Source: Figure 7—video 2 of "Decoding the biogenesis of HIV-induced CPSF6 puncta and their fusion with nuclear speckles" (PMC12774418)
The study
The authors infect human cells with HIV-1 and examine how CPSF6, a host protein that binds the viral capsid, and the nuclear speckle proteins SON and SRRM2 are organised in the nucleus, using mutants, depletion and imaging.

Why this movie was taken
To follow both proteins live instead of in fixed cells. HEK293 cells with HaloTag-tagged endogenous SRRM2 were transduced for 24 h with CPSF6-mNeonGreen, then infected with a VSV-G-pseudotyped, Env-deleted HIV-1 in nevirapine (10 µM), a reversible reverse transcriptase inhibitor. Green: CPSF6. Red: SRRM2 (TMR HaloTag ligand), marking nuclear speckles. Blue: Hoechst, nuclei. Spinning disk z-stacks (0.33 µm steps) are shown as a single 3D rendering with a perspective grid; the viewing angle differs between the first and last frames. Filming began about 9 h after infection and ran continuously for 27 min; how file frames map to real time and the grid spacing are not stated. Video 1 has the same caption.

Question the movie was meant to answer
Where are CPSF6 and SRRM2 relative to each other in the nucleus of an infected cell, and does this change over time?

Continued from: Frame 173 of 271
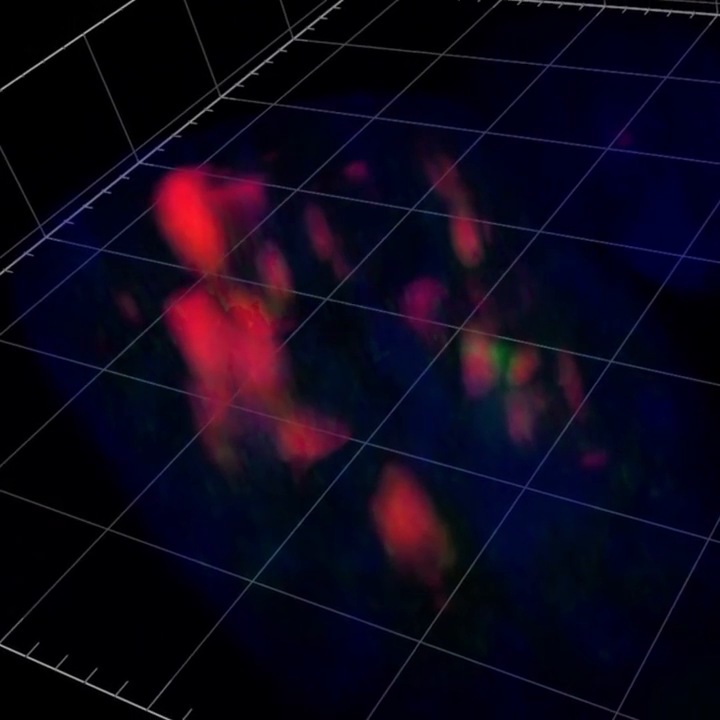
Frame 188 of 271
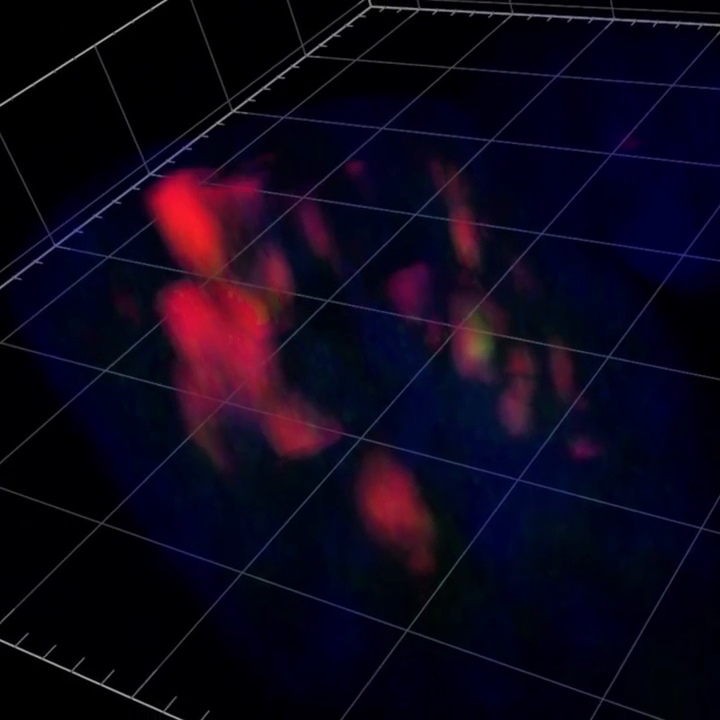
The CPSF6 focus moves back over the flank of the SRRM2 lobe it had been beside, the body nearer the largest assembly. Most of the CPSF6 signal there is mixed with SRRM2, while the small rounded speckle is left mostly SRRM2 with a clear space beside it in this view. Staying at this lobe while changing position on it suits a small assembly held loosely at a speckle surface. The new overlap could be CPSF6 penetrating the body. As the viewpoint turns, however, CPSF6 shifts slightly more than the SRRM2 beneath it, which puts its centre about one lobe-width to the near side. Since the last such overlap also undid itself, CPSF6 lying over the surface is likelier.

SRRM2 keeps its main bodies, though the largest assembly's cleft fills in and the isolated speckle becomes more angular, so reshaping or uneven depth sampling is again not confined to the contact. All this comes in one early step. The overlap then persists only as the viewpoint turns, so its duration is unknown.

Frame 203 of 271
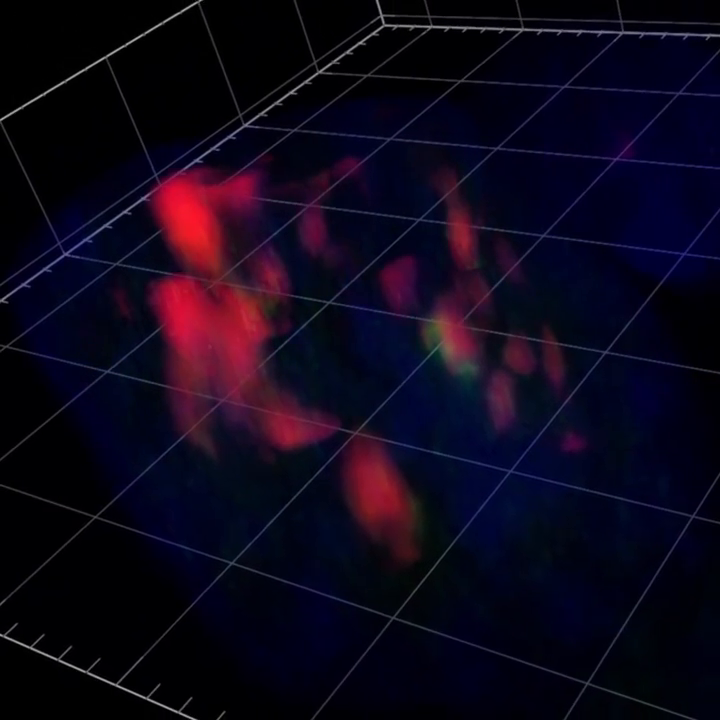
The CPSF6 assembly again changes sides on its speckle. It now forms a crescent along the SRRM2 body's opposite flank, facing the largest assembly, and curls around one end, while the body's core returns to mostly SRRM2. CPSF6 moves farther than the neighbouring speckles, so nuclear drift or the turning view cannot explain the swap. The previous overlap has undone itself, as expected for CPSF6 lying over the surface rather than mixing in. Staying in contact through this rearrangement supports loose, mobile adhesion between distinct assemblies. The SRRM2 body could instead have rotated or reshaped beneath CPSF6, and an unlabelled capsid at its core remains a guess.

SRRM2 also reshapes elsewhere: two touching bodies beyond the contact separate clearly, and a small far-side body extends toward its neighbour. CPSF6 leaves a faint fringe on the isolated speckle, too weak to call recruitment. These changes come in one early step and then hold, so speed and contact lifetime remain unknown.

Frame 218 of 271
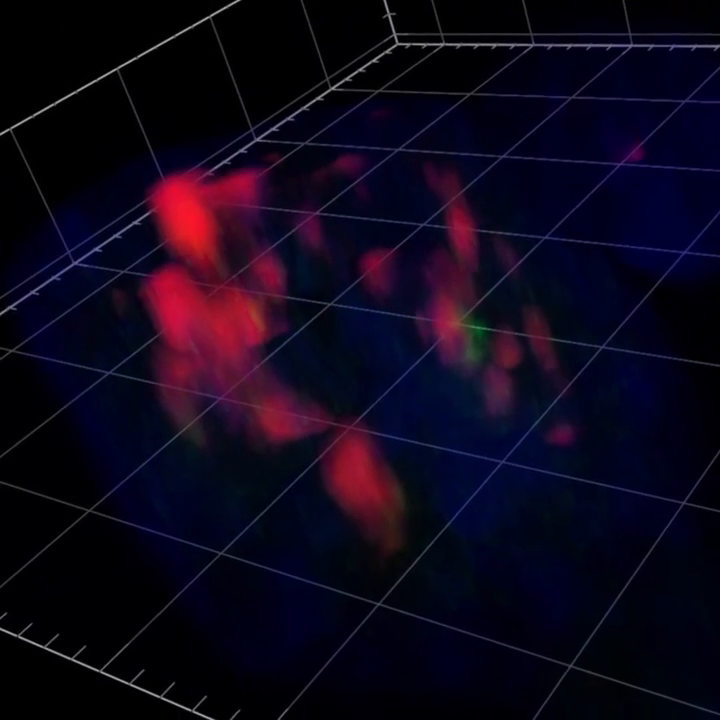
The CPSF6 assembly swaps sides again: the crescent facing the largest assembly is gone, and CPSF6 now lies as a small forked patch on the opposite flank of the same SRRM2 body. The rounded speckle that seems to face it lies deeper, so only the one body is close. CPSF6 shifts against the small displacement shared by the speckles, so nuclear drift cannot explain the swap. Most of the patch is CPSF6 alone, with mixed signal only where it meets the SRRM2 body, which again supports two distinct assemblies in loose contact. Returning to a flank it occupied before looks like back-and-forth wandering around a speckle, perhaps limited by chromatin, not progressive entry. CPSF6 dispersing on one flank and gathering on the other is also possible, since the transit itself is not seen.

SRRM2 in the contacted body extends toward the elongated speckle beyond it, and the largest assembly's lobes separate more clearly, which reshaping or uneven depth sampling could do. These changes come in one early step, then hold. The largest assembly's tail also seems to draw near the isolated speckle, but that gap narrows steadily as the viewpoint turns, so the two are mostly coming into line, not approaching.

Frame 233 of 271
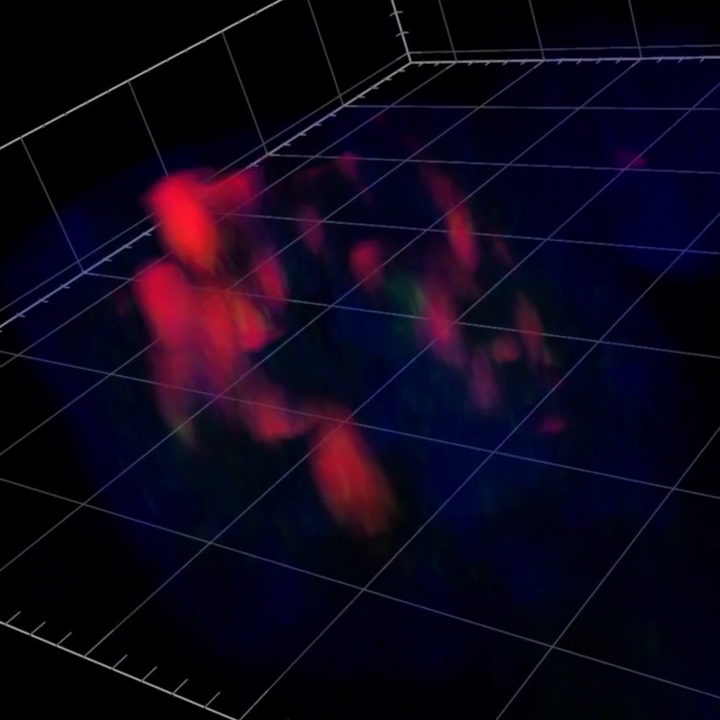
The CPSF6 assembly crosses back to the flank of the SRRM2 body that faces the largest assembly, and the forked patch on the other side is gone. It shifts much farther than the SRRM2 body, so drift or the turning view cannot explain the swap. Returning to this side strengthens the picture of a small assembly wandering around one speckle, probably held by weak adhesion or by surrounding chromatin. CPSF6 now forms a dim, diffuse patch with only a thin mixed border on the speckle, so contact looks looser than in the earlier crescent. The dimming again argues against net recruitment, though defocus or CPSF6 dispersing and regathering could contribute.

SRRM2 in the contacted body narrows and the rounded speckle nearby fades, both in one early step. The largest assembly's tail now appears to meet the isolated speckle through a faint bridge, but the two keep closing as the viewpoint turns and their centres reconstruct far apart, so overlap in projection is likelier than touching or coalescence. Neither the speed of the CPSF6 swap nor contact lifetime can be read.

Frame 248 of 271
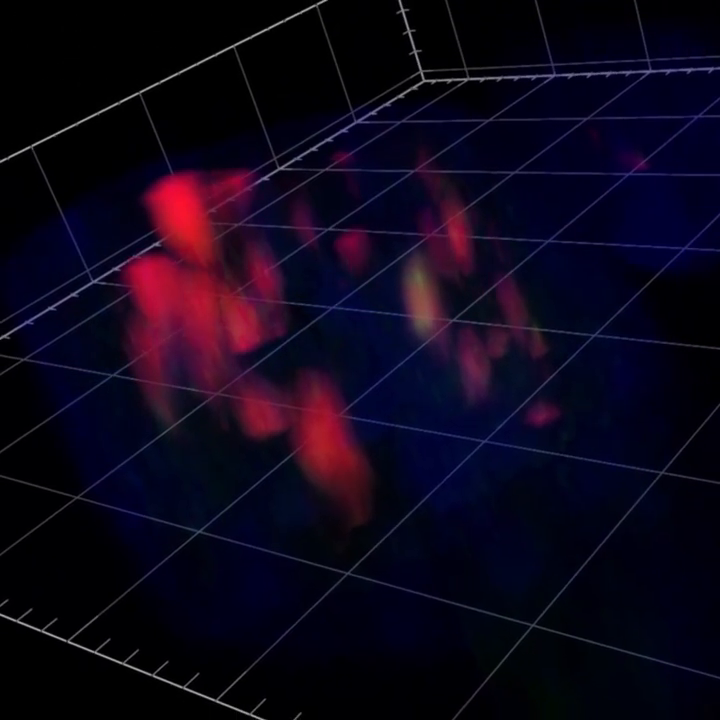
CPSF6 and SRRM2 now share one compact, oval body, the most complete overlap so far. The CPSF6 patch that bordered the speckle's flank has gathered over the SRRM2 body and brightened, leaving only a slightly CPSF6-rich upper end and a faint SRRM2 tail below. Allowing for the displacement shared with the other speckles, the SRRM2 body stays roughly in place, so CPSF6 probably moved onto it. The looser contact in the last note was therefore not the start of release.

This overlap reopens the possibility of real mixing, which I had come to think unlikely. Earlier overlaps undid themselves, however, so CPSF6 lying above or below SRRM2, or coating it, remains possible. The brightening could be CPSF6 regathering or better focal sampling.

Elsewhere, the faint bridge between the largest assembly and the isolated speckle thins, weakening the case for coalescence. All this comes in one early step, then holds while the viewpoint turns, so the overlap's lifetime is unknown.

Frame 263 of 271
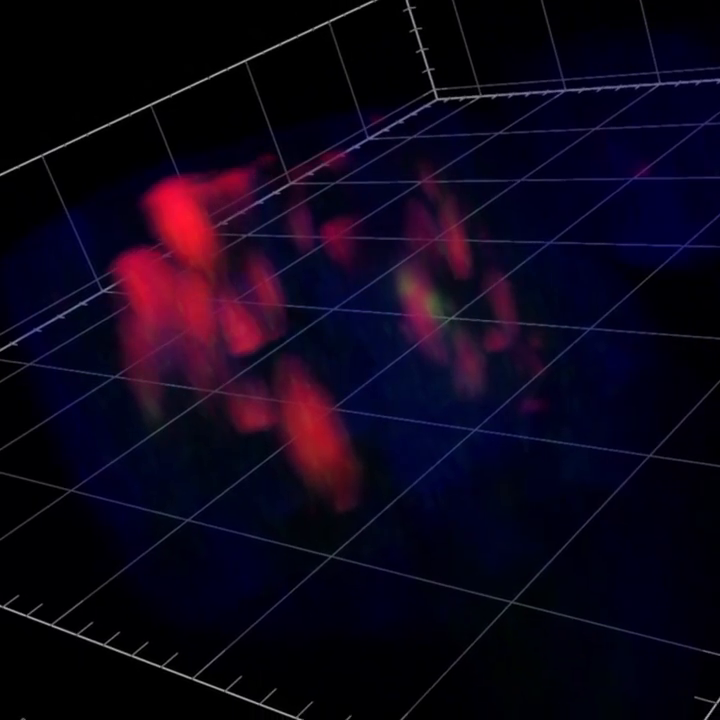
CPSF6 and SRRM2 separate again within the shared body. The SRRM2 core re-emerges, and CPSF6 now sits as two patches, one over the end facing the largest assembly and one on the opposite flank, with mixed signal at their borders. The complete overlap in the last note was therefore more likely CPSF6 lying over or around SRRM2 than lasting mixing.

CPSF6 on both sides at once also weakens my picture of a single compact assembly hopping from flank to flank. A deformable CPSF6 coat, patchy around the speckle surface, would produce both the side swaps and the overlaps. The assembly could instead have split, or two foci could have been present all along. Either way, CPSF6 remains at this speckle, supporting persistent but mobile association.

SRRM2 in the elongated body beyond the contact curves, while a small body near it fades; reshaping or uneven depth sampling could explain both. All this comes in one early step, then holds as the viewpoint turns.

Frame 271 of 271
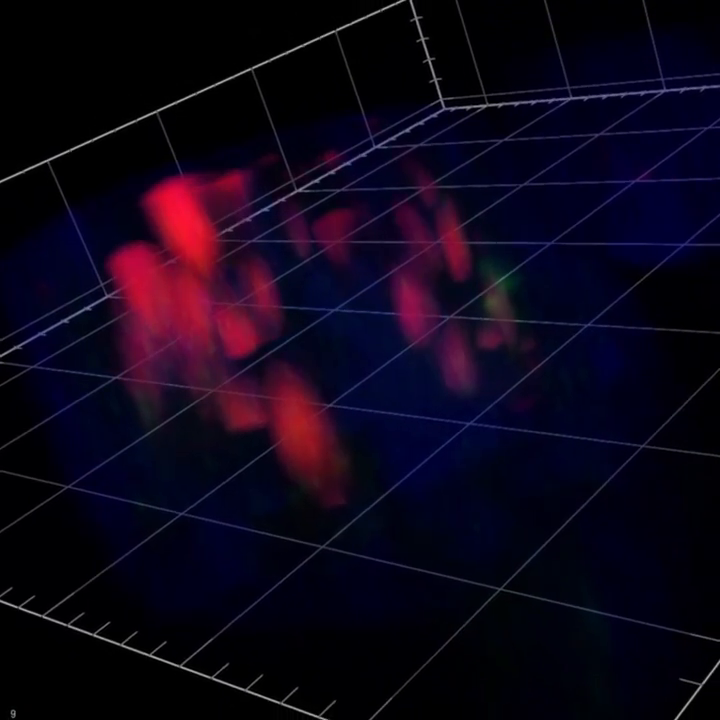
The CPSF6 assembly leaves the SRRM2 body it had flanked, crosses the gap and now lies over the curved speckle opposite. The first body is left mostly SRRM2, with no CPSF6 patch remaining. The neighbouring speckles barely shift, and the final short turn places CPSF6 roughly three lobe-widths from the old body, so nuclear drift or the turning view cannot explain the transfer. My previous note's patchy coat persisting on one speckle now looks unlikely: a mobile assembly exchanging one speckle surface for another fits better, though CPSF6 dispersing and regathering is possible because the crossing is unseen.

CPSF6 mixes with much of the new speckle's signal but frays beyond its upper end, while the lower tip stays mostly SRRM2. Contact, partial mixing and overlap in depth remain possible.

The change comes in one early step, then holds. Over the movie, CPSF6 appears first between speckles, then repeatedly against or over them, without lasting fusion. Its signal about doubles early and then fluctuates, while nucleoplasmic CPSF6 fades roughly fourfold, probably by bleaching, so later growth may be hidden. This favours loose association between distinct assemblies, but with no capsid label or uninfected control here, it cannot show that virus drives it.

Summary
In this HEK293 nucleus, SRRM2 stays condensed in about ten speckles while CPSF6 is mostly dim and diffuse, with one discernible focus. From other work, HIV-1 capsids can nucleate CPSF6 condensates that associate with speckles, without needing reverse transcription [PMC10325960]. Capsids are unlabelled here, so a viral core is a guess.

Filming starts about 9 h after infection and lasts 27 min, shown as 18 successive stacks, about 1.5 min each if evenly spaced. Frames 1–61 show the focus between speckles, brightening about twofold by frame 38, then holding a level total while its shape changes. It comes up against an SRRM2 lobe at frame 79 and flanks it by 106. It overlaps the lobe at 113–128, then shifts repeatedly around it. Near-complete overlap at 248 partly undoes itself by 263. By 271, CPSF6 lies over a different speckle. With even spacing, contact begins roughly 8–9 min into filming.

CPSF6 shows no lasting fusion. Its focus fluctuates after contact without a steady rise, but nucleoplasmic CPSF6 fades about fourfold while Hoechst holds, probably by bleaching, so growth may be hidden. Speckles keep their main bodies while their edges and lobes change, though uneven depth sampling could contribute.

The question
The movie answers this partly. CPSF6 and SRRM2 form largely distinct assemblies whose relationship changes: CPSF6 is separate from speckles at frame 61, overlaps one at 128, borders it as a crescent at 203 and lies over another at 271. The approaches at 79 and 106 occur while neighbouring speckles move little, so nuclear drift cannot explain them. This supports CPSF6 assembling first and meeting a speckle later, although weak mixed signal in one speckle at frame 1 leaves earlier association possible.

The turning view adds depth. From 122 to 188, CPSF6 stays within about two lobe-widths of one lobe, while a rounded speckle that looks adjacent lies about four lobe-widths from CPSF6. The apparent bridge at 173 is therefore overlap in projection, whereas nearness to the lobe is real. The turn cannot separate surface contact from partial mixing, and before frame 122 depth is unknown. One nucleus, without a capsid label or uninfected control, cannot show that virus drives it.

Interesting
1. CPSF6 changes sides on its speckle, and overlaps come apart (128–143, 248–263). This could mean two immiscible condensates adhering weakly. Moderately sure of the movement, less of the mechanism. Fast isotropic 3D imaging with labelled capsid, plus FRAP of each protein, would test it.

2. CPSF6 apparently transfers to another speckle between 263 and 271, about three lobe-widths away, within one stack interval. Speckle association may be reversible, with one assembly visiting several speckles, or CPSF6 may disperse and regather. Low confidence, since the crossing is unseen. Photoactivating CPSF6 in the focus and tracking it alongside capsid would distinguish these; SON or SRRM2 depletion would test what holds it.

3. SRRM2 lobes seem to touch, blend and separate again without clear lasting coalescence, even far from CPSF6. Chromatin or a stiff speckle core may resist fusion. Low confidence, because depth sampling could mimic it and at least one apparent bridge (233) comes mainly from the turning view. Comparing uninfected and infected cells at finer time resolution, with segmented 3D volumes and perturbed transcription, would test it.

